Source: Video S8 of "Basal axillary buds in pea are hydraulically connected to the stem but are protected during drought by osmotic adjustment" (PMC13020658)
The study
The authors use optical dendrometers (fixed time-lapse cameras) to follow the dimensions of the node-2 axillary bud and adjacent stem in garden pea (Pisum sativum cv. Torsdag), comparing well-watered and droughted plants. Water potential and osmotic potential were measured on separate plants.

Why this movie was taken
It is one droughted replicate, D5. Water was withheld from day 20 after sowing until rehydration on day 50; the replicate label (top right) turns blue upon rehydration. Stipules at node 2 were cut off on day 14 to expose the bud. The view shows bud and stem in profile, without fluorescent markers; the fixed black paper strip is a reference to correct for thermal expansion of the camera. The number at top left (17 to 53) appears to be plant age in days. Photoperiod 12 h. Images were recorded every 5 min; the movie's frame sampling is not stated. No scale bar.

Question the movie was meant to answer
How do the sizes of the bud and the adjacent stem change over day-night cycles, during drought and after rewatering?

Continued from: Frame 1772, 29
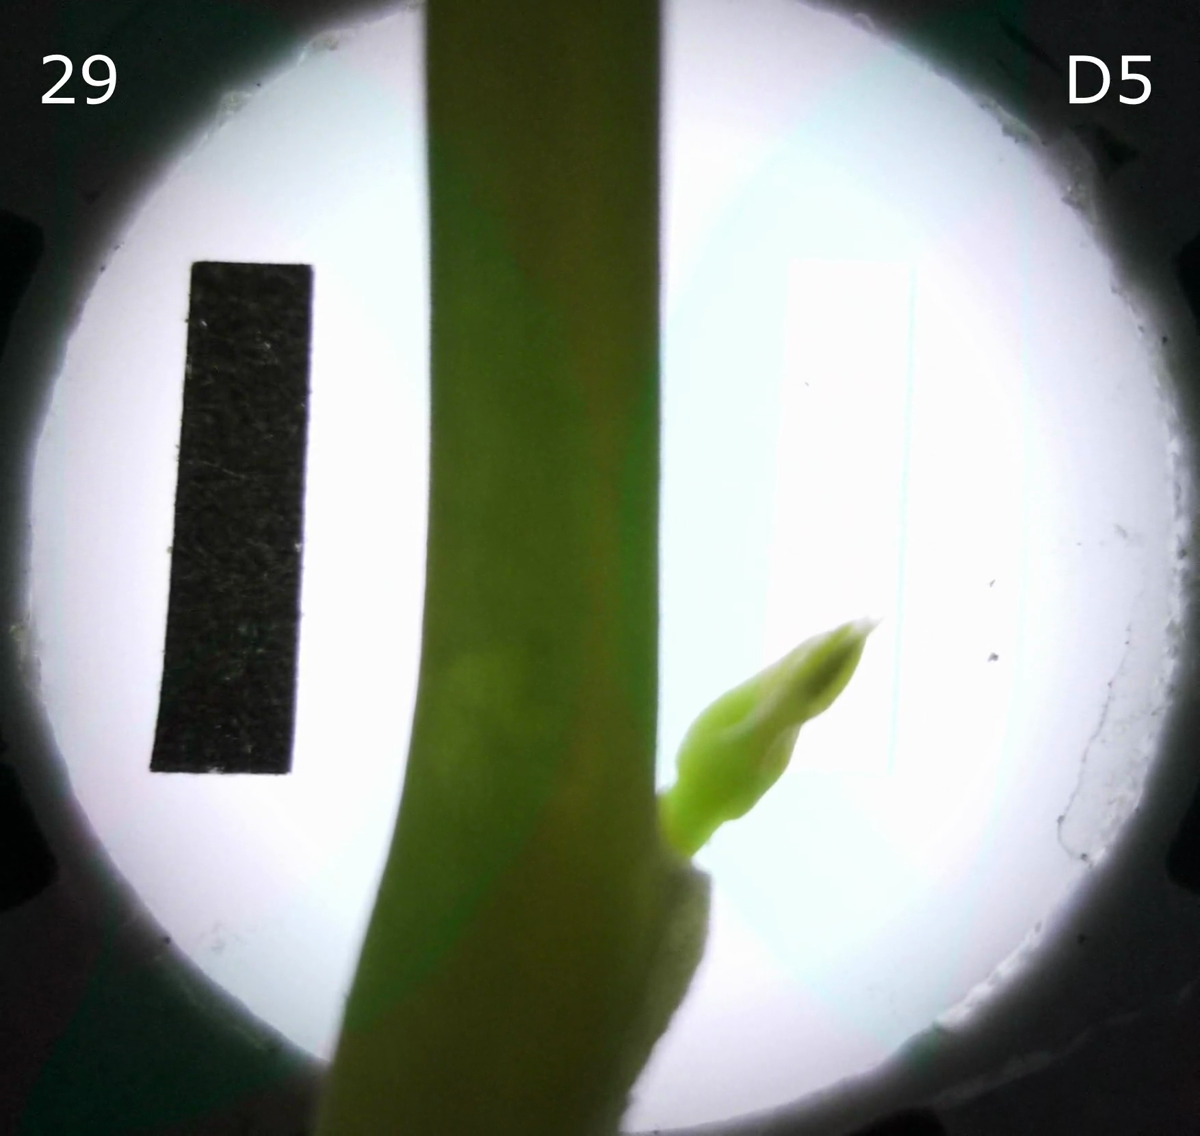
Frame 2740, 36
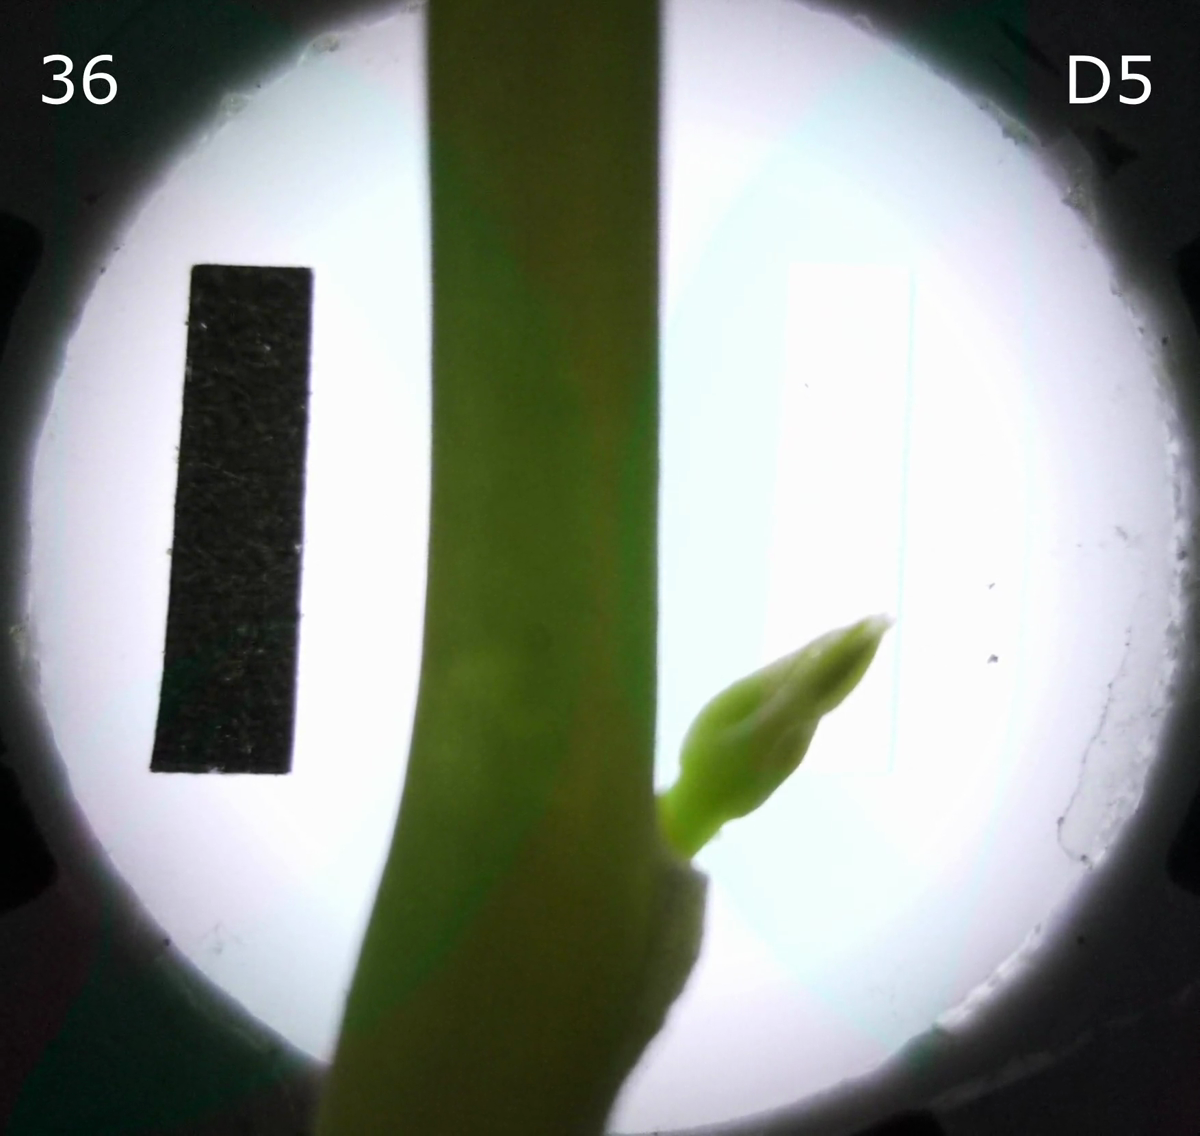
Drought begins to show in the stem as a growing daily swing, while the bud rests for several days and then resumes slow growth. The stem stops widening around days 31 to 33. Its daily swing, about 1% until day 34, then reaches roughly 2.5% on day 36. It shrinks during the warm, probably lit, half of the cycle and regains nearly all of its width in the cool half. This is probably transpiration outrunning uptake from drying soil by day, drawing water from living stem cells that refill at night. The stipule stump below the bud has drawn inward more clearly, probably through withering, so it is a poor gauge of stem water status.

The bud scarcely changes from day 30 to day 34. It then lengthens slowly through days 35 and 36, ending about 7% longer and a tenth thicker than late on day 29, with its tip still closed. Its growth returns just as daytime stem shrinkage becomes clear, so the earlier rest was probably not caused by lack of water; apical restraint or limited sugar are likelier. Bud girth does not fall while the stem shrinks by day, which suggests that its water is less readily drawn out.

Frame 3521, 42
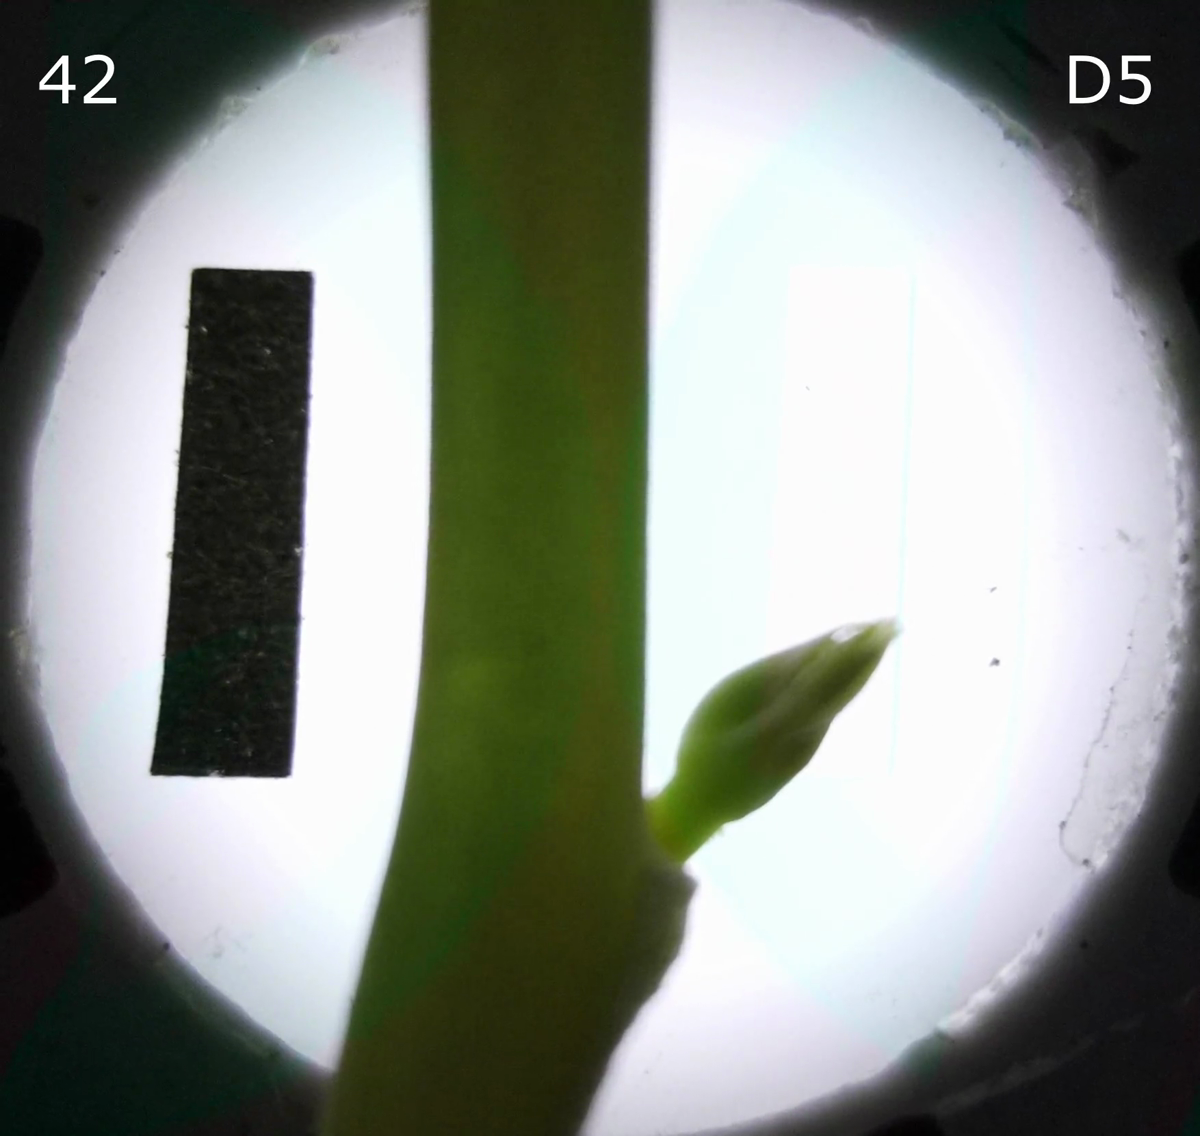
The stem is now losing water while the bud holds its own, the first clear divergence between them. Each day the stem shrinks by 2–3% in the warm, probably lit, half of the cycle and regains much of this in the cool half, but the nightly peak falls by about 3% from day 37 to day 42. Night-time refilling no longer restores full width. Overall the stem is some 4–5% narrower, mostly at the flank beside the bud. Rising xylem tension is probably drawing water from living stem cells, chiefly in cortex and pith.

The bud lengthens by about 6% and its leafy middle thickens by about a tenth, nearly all before day 40; it then keeps its girth to within about 1%. From day 37 its tip advances mainly in the cool half, when the stem refills, whereas in the earlier bursts it advanced in the warm half. Daytime loss of turgor probably now limits wall extension, leaving growth to the night. The bud also transmits less light, probably because its leaves thicken or green. Its narrow base thins by several per cent, so this stalk behaves more like the stem. Solute accumulation or a weak hydraulic link to the stem could protect turgor in the leafy part; size alone cannot separate them.

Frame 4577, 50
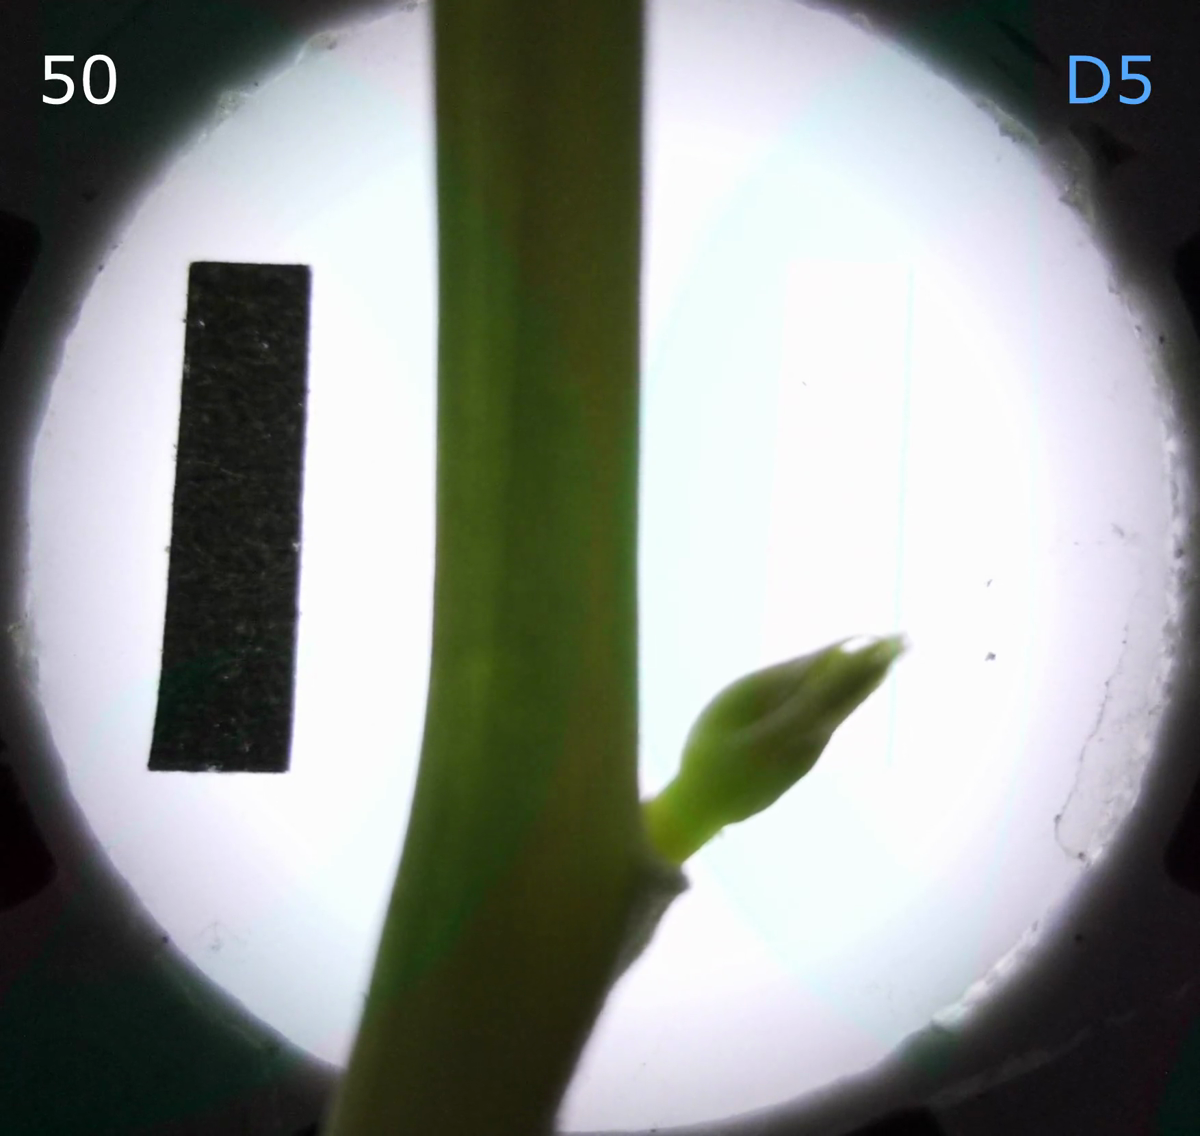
Rewatering begins to refill a stem that had lost water day after day. By day 50, before rewatering, the stem is about a tenth narrower than on day 42. It still swings by roughly 3–4% a day, recovering partly in the cool, probably dark, half, but each cycle ends lower than the last, so its living cells are in a deepening water deficit. Within about two hours of rewatering its flanks move apart by about 4%, a third of the loss since day 42. This comes in the cool half, before the probably lit half begins, when little water should be leaving the leaves. The roots and at least some xylem vessels therefore still conduct water, and falling xylem tension probably lets cortex and pith cells draw it back by osmosis. This speed fits refilling better than new growth.

The bud lost far less. During the late drought its leafy middle thins by only about 2%, though it looks more creased and its narrow base thins by about 4%. Its length, slightly greater than on day 42, does not shrink. The bud had leaned lower during drought and now lifts partway, probably because its base or the adjacent stem is regaining turgor. The girth of its leafy middle does not yet clearly recover. The withered stipule stump does not refill.

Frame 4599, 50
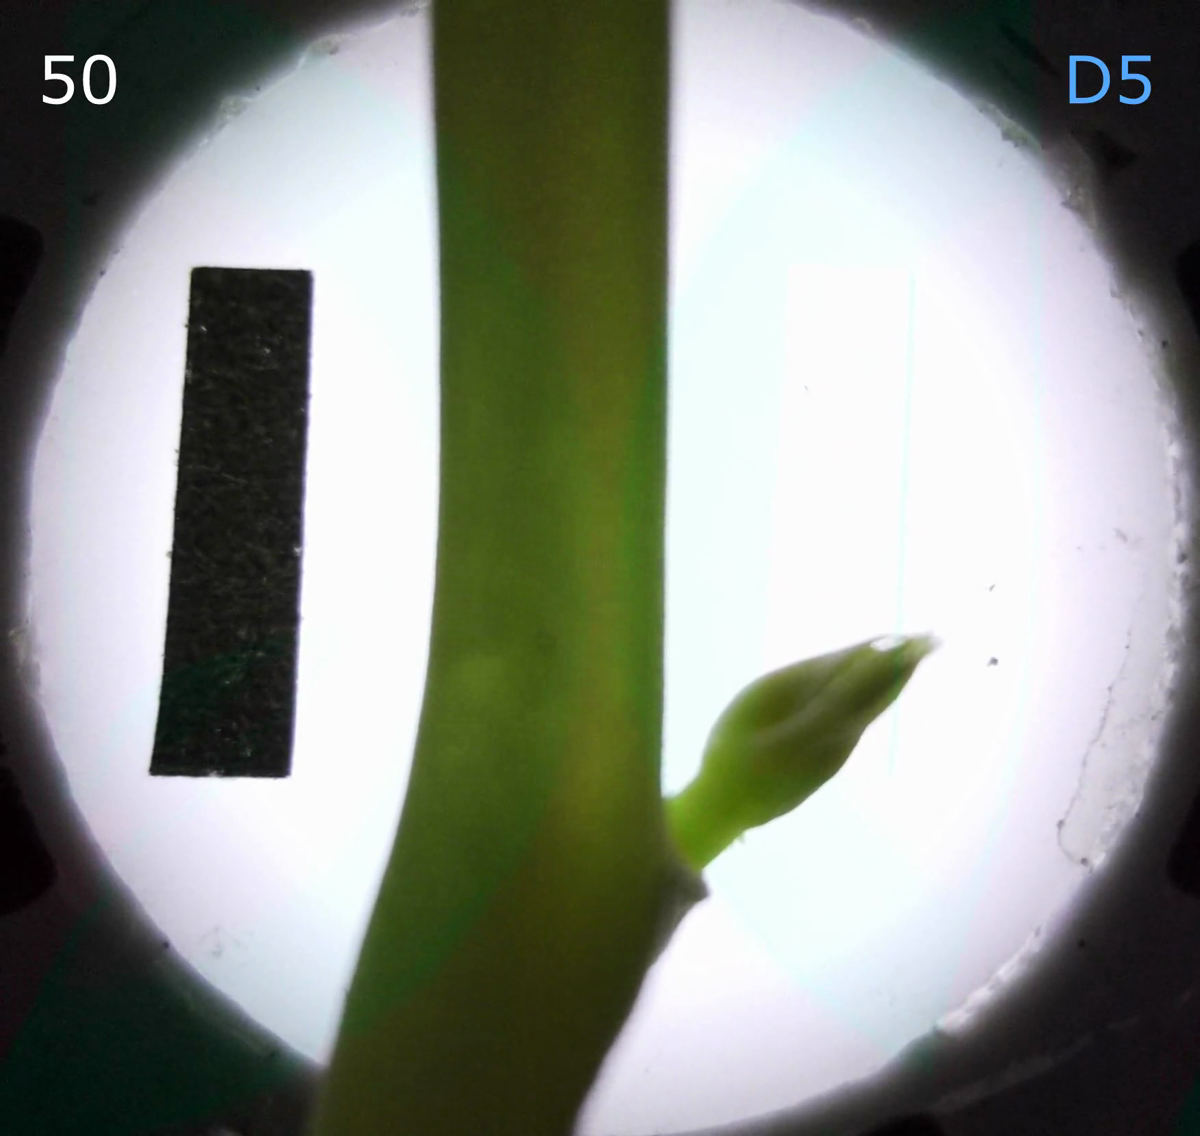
The stem is refilling much faster than before: it widens by about 11% within some four hours of day 50, and the later part brings the larger gain, so recovery has not begun to level off. It is now about 4% wider than on day 42 and close to its greatest width during the drought. Water supplied by the roots is probably relaxing xylem tension, letting cortex and pith cells draw water in by osmosis and stretch their walls. The stem also bends briefly towards the bud and back, as if one side refilled before the other. By the end it transmits clearly more light, perhaps because water is entering air spaces between cells as well as the cells themselves; in other plants, flooded air spaces make tissue translucent [PMC3830496]. Such strong recovery indicates that many cells kept intact membranes and solutes, and that any embolism left a working xylem route.

The bud is mostly carried outward on the swelling flank, and its lifting has stopped. Its leafy middle and narrow base each thicken by about 5%, slightly more than the girth the leafy middle lost in late drought, while no clear gain in length emerges and the tip stays closed. This could be refilling, with growth just beginning.

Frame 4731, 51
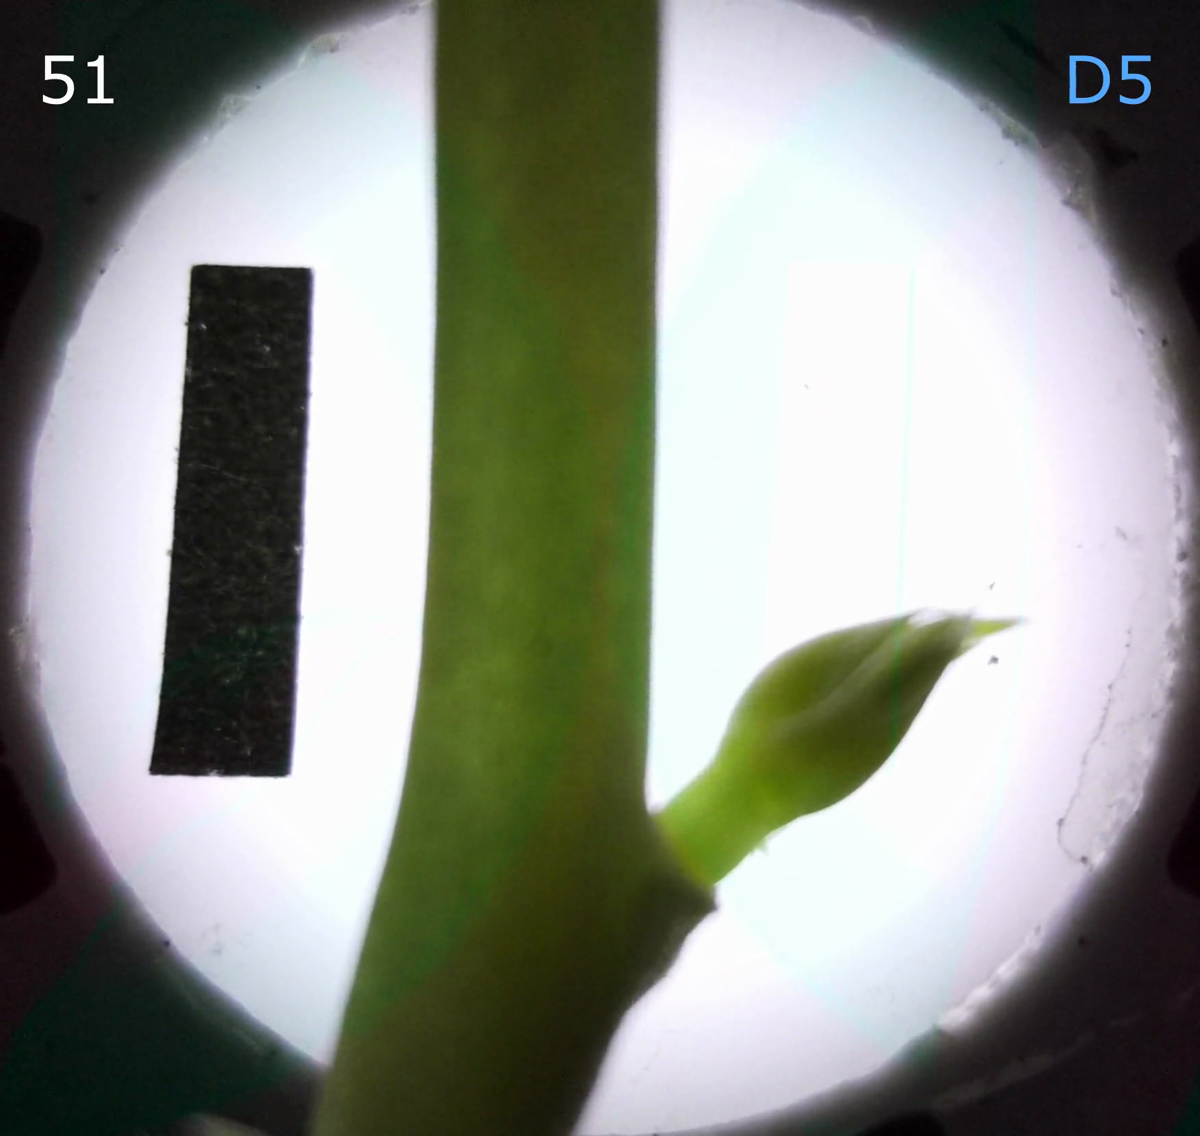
The rewatered bud is now growing strongly, while the stem overshoots and then gives water back. For about three hours the stem goes on widening, to slightly above its greatest width during drought, and transmits still more light. It then narrows slowly through the rest of day 50 and the following night, ending about 2% narrower than at the start of this stretch and less translucent. Stomata may still have been largely closed at first, letting root supply overfill the tissue; in rewatered quinoa, root hydraulics recover before stomata reopen [PMC13467730]. Water leaving flooded air spaces as transpiration resumes could explain both the slimming and the dimming.

The bud lengthens by about a third. Its leafy middle thickens by about an eighth, all within the first half-day, while its base thickens by more than a fifth and keeps thickening. A narrow pale point, probably a young leaf tip, projects from the apex; the leaves otherwise stay folded. Elongation runs through both halves of the cycle and fastest in the first half-day.

The bud lost little size during drought, so refilling alone can hardly explain this gain. Restored turgor, perhaps helped by solutes accumulated during drought, probably drives wall yielding. A changed hormonal signal, such as weaker apical restraint or root-derived cytokinin, could also release the bud, but is not tested here.

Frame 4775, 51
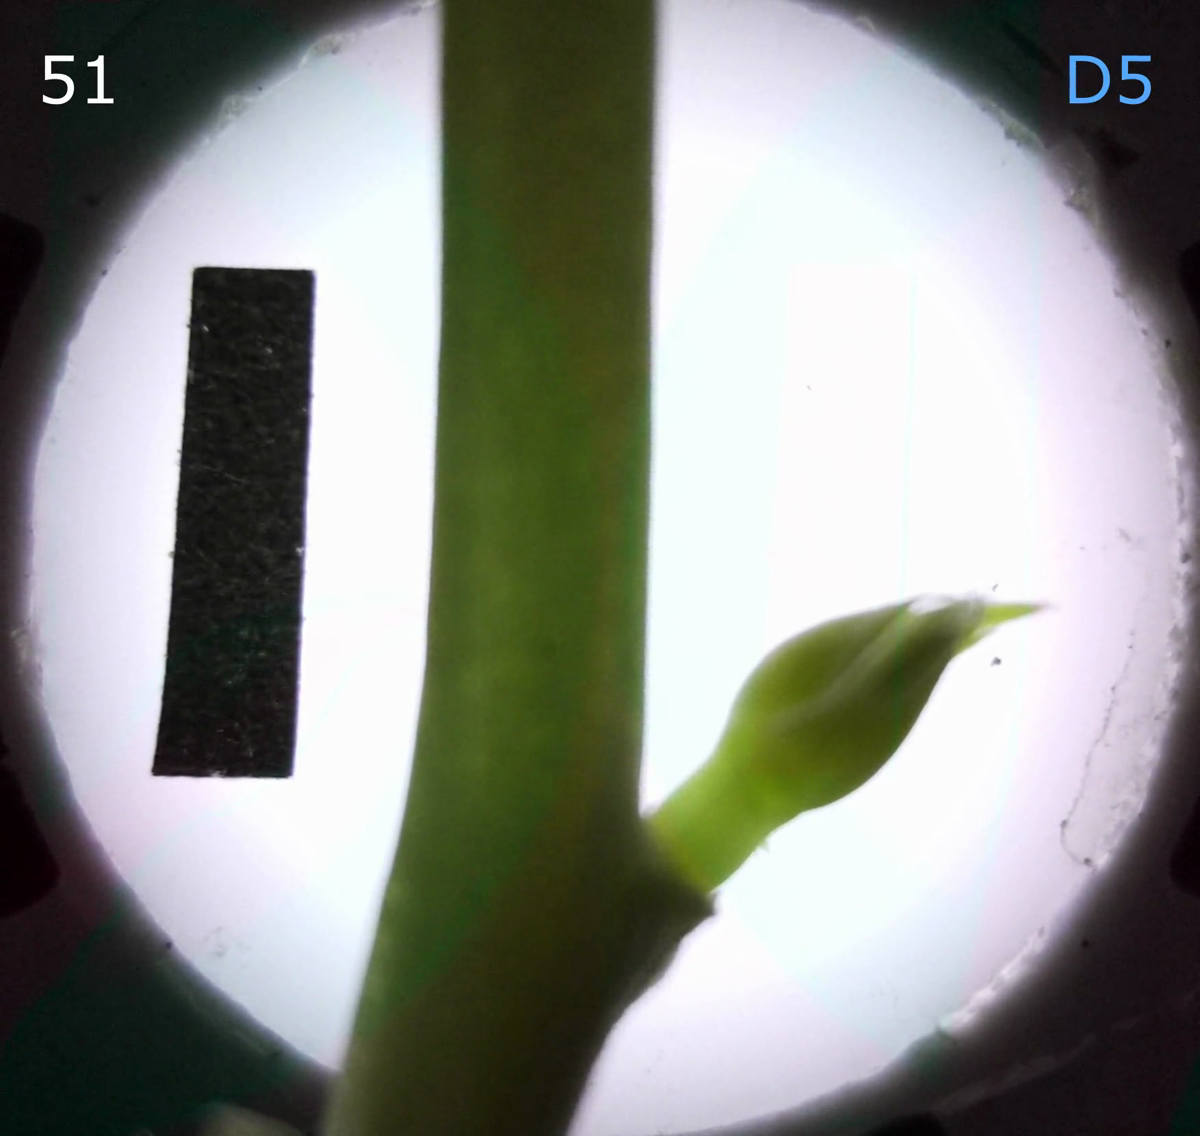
The rewatered bud keeps growing while the stem loses water again, so their sizes now change in opposite directions. The bud lengthens by about a tenth in under eight hours, with its tip advancing and lifting steadily and its pale, narrow apical point projecting farther. The leafy middle gains no girth, but the stalk-like base goes on thickening by several per cent. The leaves have not visibly unfolded, so this is continued outgrowth, not yet an open branch.

The stem narrows by about 5%, most clearly above the node, where both flanks move inward; the fixed strip moves much less. Its translucency also falls back towards its earlier level. This stretch lies in the warm, probably lit, half of the cycle, and the stem narrows much faster than it did overnight. Transpiration therefore probably exceeds root supply and raises xylem tension, drawing water from the stem's living cells and air spaces. The bud can still take up water as the stem gives it up, probably because its expanding cells maintain a lower water potential through solutes and yielding walls. Phloem-delivered water is another possibility.

